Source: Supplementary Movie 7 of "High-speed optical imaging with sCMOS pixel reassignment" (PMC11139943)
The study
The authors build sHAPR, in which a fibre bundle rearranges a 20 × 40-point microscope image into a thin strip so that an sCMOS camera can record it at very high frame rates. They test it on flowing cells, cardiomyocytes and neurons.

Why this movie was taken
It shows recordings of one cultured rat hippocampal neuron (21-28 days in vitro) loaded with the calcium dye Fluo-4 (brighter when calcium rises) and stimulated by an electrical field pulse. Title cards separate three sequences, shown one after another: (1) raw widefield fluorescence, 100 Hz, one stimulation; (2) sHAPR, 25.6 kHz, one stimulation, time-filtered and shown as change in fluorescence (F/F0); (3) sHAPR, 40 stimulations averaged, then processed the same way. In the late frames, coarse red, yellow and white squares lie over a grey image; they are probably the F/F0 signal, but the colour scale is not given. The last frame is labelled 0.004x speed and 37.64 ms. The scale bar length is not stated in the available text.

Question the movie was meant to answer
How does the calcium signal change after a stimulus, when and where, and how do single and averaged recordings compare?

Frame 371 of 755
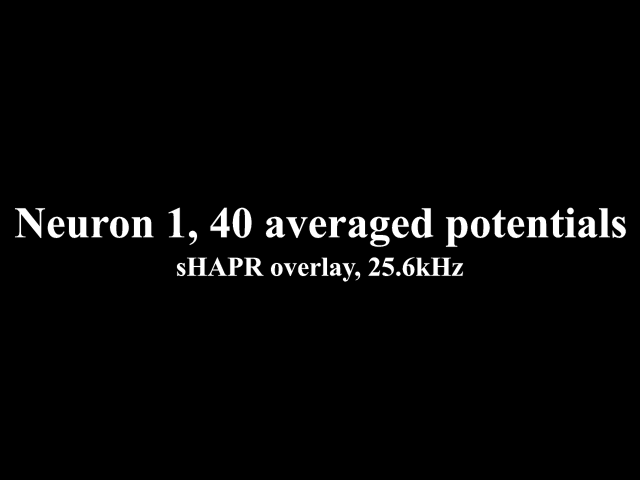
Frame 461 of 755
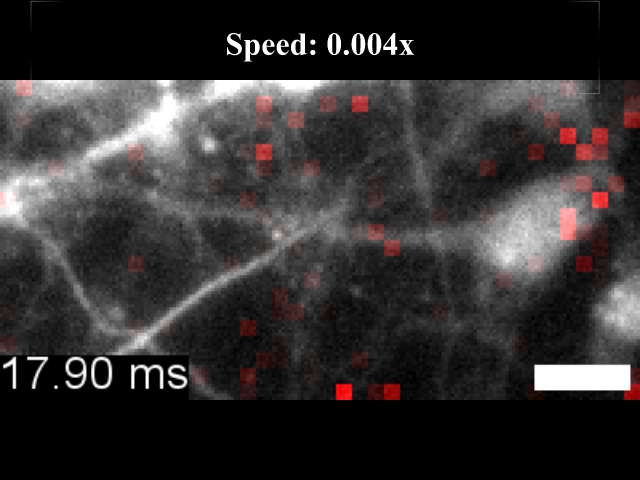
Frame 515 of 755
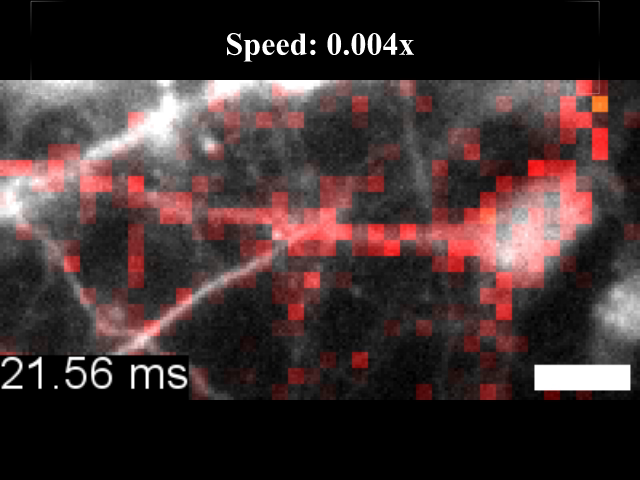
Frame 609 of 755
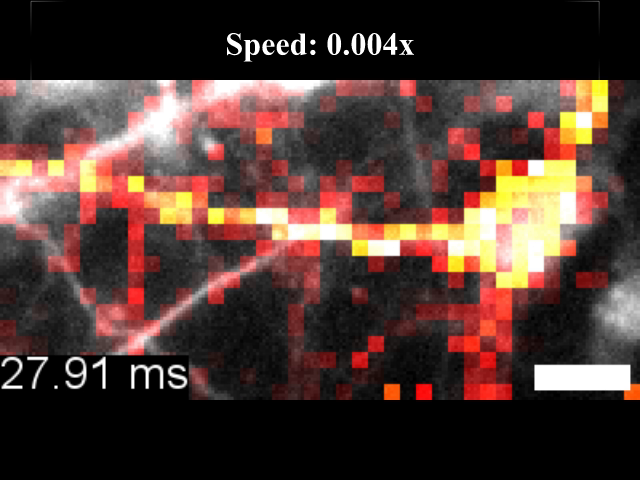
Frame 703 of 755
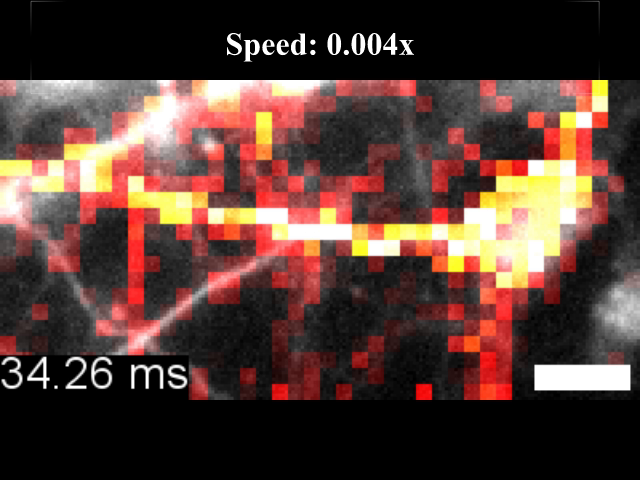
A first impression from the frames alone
The straight neurite responds about a millisecond before the dendrite, then stays far below it. Frames show: at 20.21 ms weak F/F0 signal follows the neurite for a long stretch and continues past the crossing, while most of the dendrite is still unlit. By 21.56 ms the dendrite and soma are lit, and from 23 ms on they far exceed the neurite. Known: field pulses can excite axons directly, and narrow axonal spikes admit calcium briefly. Inference: this may be an axon, of this cell or another, fired directly by the field while the soma and dendrites follow. The early but small rise is what makes it interesting, because a purely size-dependent detection threshold should favour the larger dendritic signal. Its bright baseline lowers noise and could still give it a detection advantage.

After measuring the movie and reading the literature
Thin crossing fibre brightens before the recorded neuron
In one averaged recording of one neuron, a thin straight fibre crossing the neuron's dendrite shows a faint calcium signal roughly one to two milliseconds before the neuron brightens, but a single trial and a slower recording do not show it, and neither the kind of fibre nor the cause is known.

What could not be tested comes first. There are no per-trial traces, no colour scale and about 1 ms of baseline. No other movie can repeat the test: of four opened, Movies 8-10 are masked and Movie 6 is 30 Hz. The case is one averaged sequence of one neuron; the single trial and the widefield recording of that neuron do not show the neurite responding.

Within that average, the early signal is there. The overlay is added to a fixed grey image and can be decoded. Between 19.0 and 20.4 ms the neurite gains 25 display units, the dendrite 3-5, the soma 1. Among 33,914 straight lines the best ones all trace this neurite, above the maximum of 60 shuffles; the shuffle ignores spatial correlation and I chose the window after seeing the movie. The signal lies on the ridge. An equally bright loop and a brighter bundle stay low, which speaks against a brightness advantage, movement or a lamp step. But a third of the neurite blocks do not light, and a faint patch below the crossing and the top-right process are also early.

The lead is in the foot of the trace. Scaled to the level at 25-29 ms it is about 2 ms at 20% and 0.8 ms at half-rise against the right dendrite. Scaled to the late plateau the intervals overlap at both levels, as do the fixed-threshold intervals. So the reader's own refutation test is partly met. The later, larger neurite signal is unsafe: flanking blocks are as bright, and widefield shows no neurite change beyond that of other fibres while dendrite contrast rises 60-107%.

My reading, at 0.5, is a real small calcium signal in a passing neurite. Another cell's axon firing first is an inference (0.35). The cause is open. A stated 300 ms pulse, a rise near 20 ms in Fig. 4b and the preference of long pulses for dendrites (PMC4506053) speak against direct axon firing at pulse onset. A presynaptic axon or differing trial latencies fit as well; the single trial rose about 9 ms earlier on its own clock, which may not be the same clock.

The paper does not report this in what I read; its mask removes the fibre. Early axonal excitation is known (PMC4980679). Per-trial unfiltered traces, synaptic blockers and reversed polarity would decide it.

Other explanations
Causes are not exclusive; none was tested.
1. Presynaptic axon, neuron follows by synapse (0.25). For: 1-2 ms lead, long latency. Against: no evidence of a synapse or of network drive.
2. Direct field firing of the axon, the reader's reading (0.2). For: axons are commonly the easiest part to excite (PMC4980679). Against: stated pulse is 300 ms and pulses over 1 ms favoured dendrites in rat hippocampal cultures (PMC4506053). Fig. 4b's trace also rises near 20 ms and the supplement starts fitted clips at the stimulus; if Movie 7 shares that clock, about 19 ms is late for firing at pulse onset.
3. Trial-to-trial latency differences: a few early trials lift the foot (0.25). For: dendrite rises from about 11 ms in the single trial and 20.5 ms in the average, which would be jitter if the clocks agree. Against: the averaged dendrite reaches half in about 2 ms, faster than the single trial, so it is not visibly smeared.
4. Noise, display floor or selection (0.15). For: 1 ms baseline, clipping, window picked afterwards, other early patches. Against: line search and grey-matched blocks.
5. Motion or illumination (0.1). Against: other high-contrast fibres and soma flat, signal on the ridge; clipped negatives leave it open.
6. Bright-baseline detection advantage (0.1). Against: loop and top bundle do not light early, though the loop's 20% onset interval is too wide (18.98-21.42) to be a strong timing control.
7. This neuron's own axon (0.1). No visible junction; not excluded.

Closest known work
Nearest: PMC4506053 (opened). Same: rat hippocampal cultures, Fluo-4, platinum bath electrodes 1 mm above the dish, axon versus dendrite excitability. Differs: population thresholds, no timing within a field; it favours dendrites for pulses over 1 ms.
PMC4980679 (opened): cultured cortical neurons; stimulation at the axon initial segment immediate, at the soma delayed and unreliable. Differs: local electrodes, electrical readout.
PMC9795003 (opened): field-stimulated hippocampal cultures, 30 Hz Fura-2, dendrites before soma. Differs: slow, no axon timing.
PMC4647111 (opened): resampled fast imaging; method only.
PMC11139943 (source, opened): same recording, neurite masked out.
Left as new: one optical example, in one averaged recording, of a crossing neurite with an early foot 1-2 ms before the dendrite.

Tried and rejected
Half-rise as the measure of the lead: intervals overlap with the left dendrite, and with the right dendrite on the late plateau. Late amplitude as the neurite's own: flanks as bright and widefield flat. Widefield +3.0% at the first post-stimulus frame: loop +2.6 and top bundle +2.9, so global. Translated copies of the first, partly off-ridge block set: 1.3% of 300 reached the observed 23.6; the highest overlap the same fibre around and beyond the crossing. Conduction direction: ends not separable.

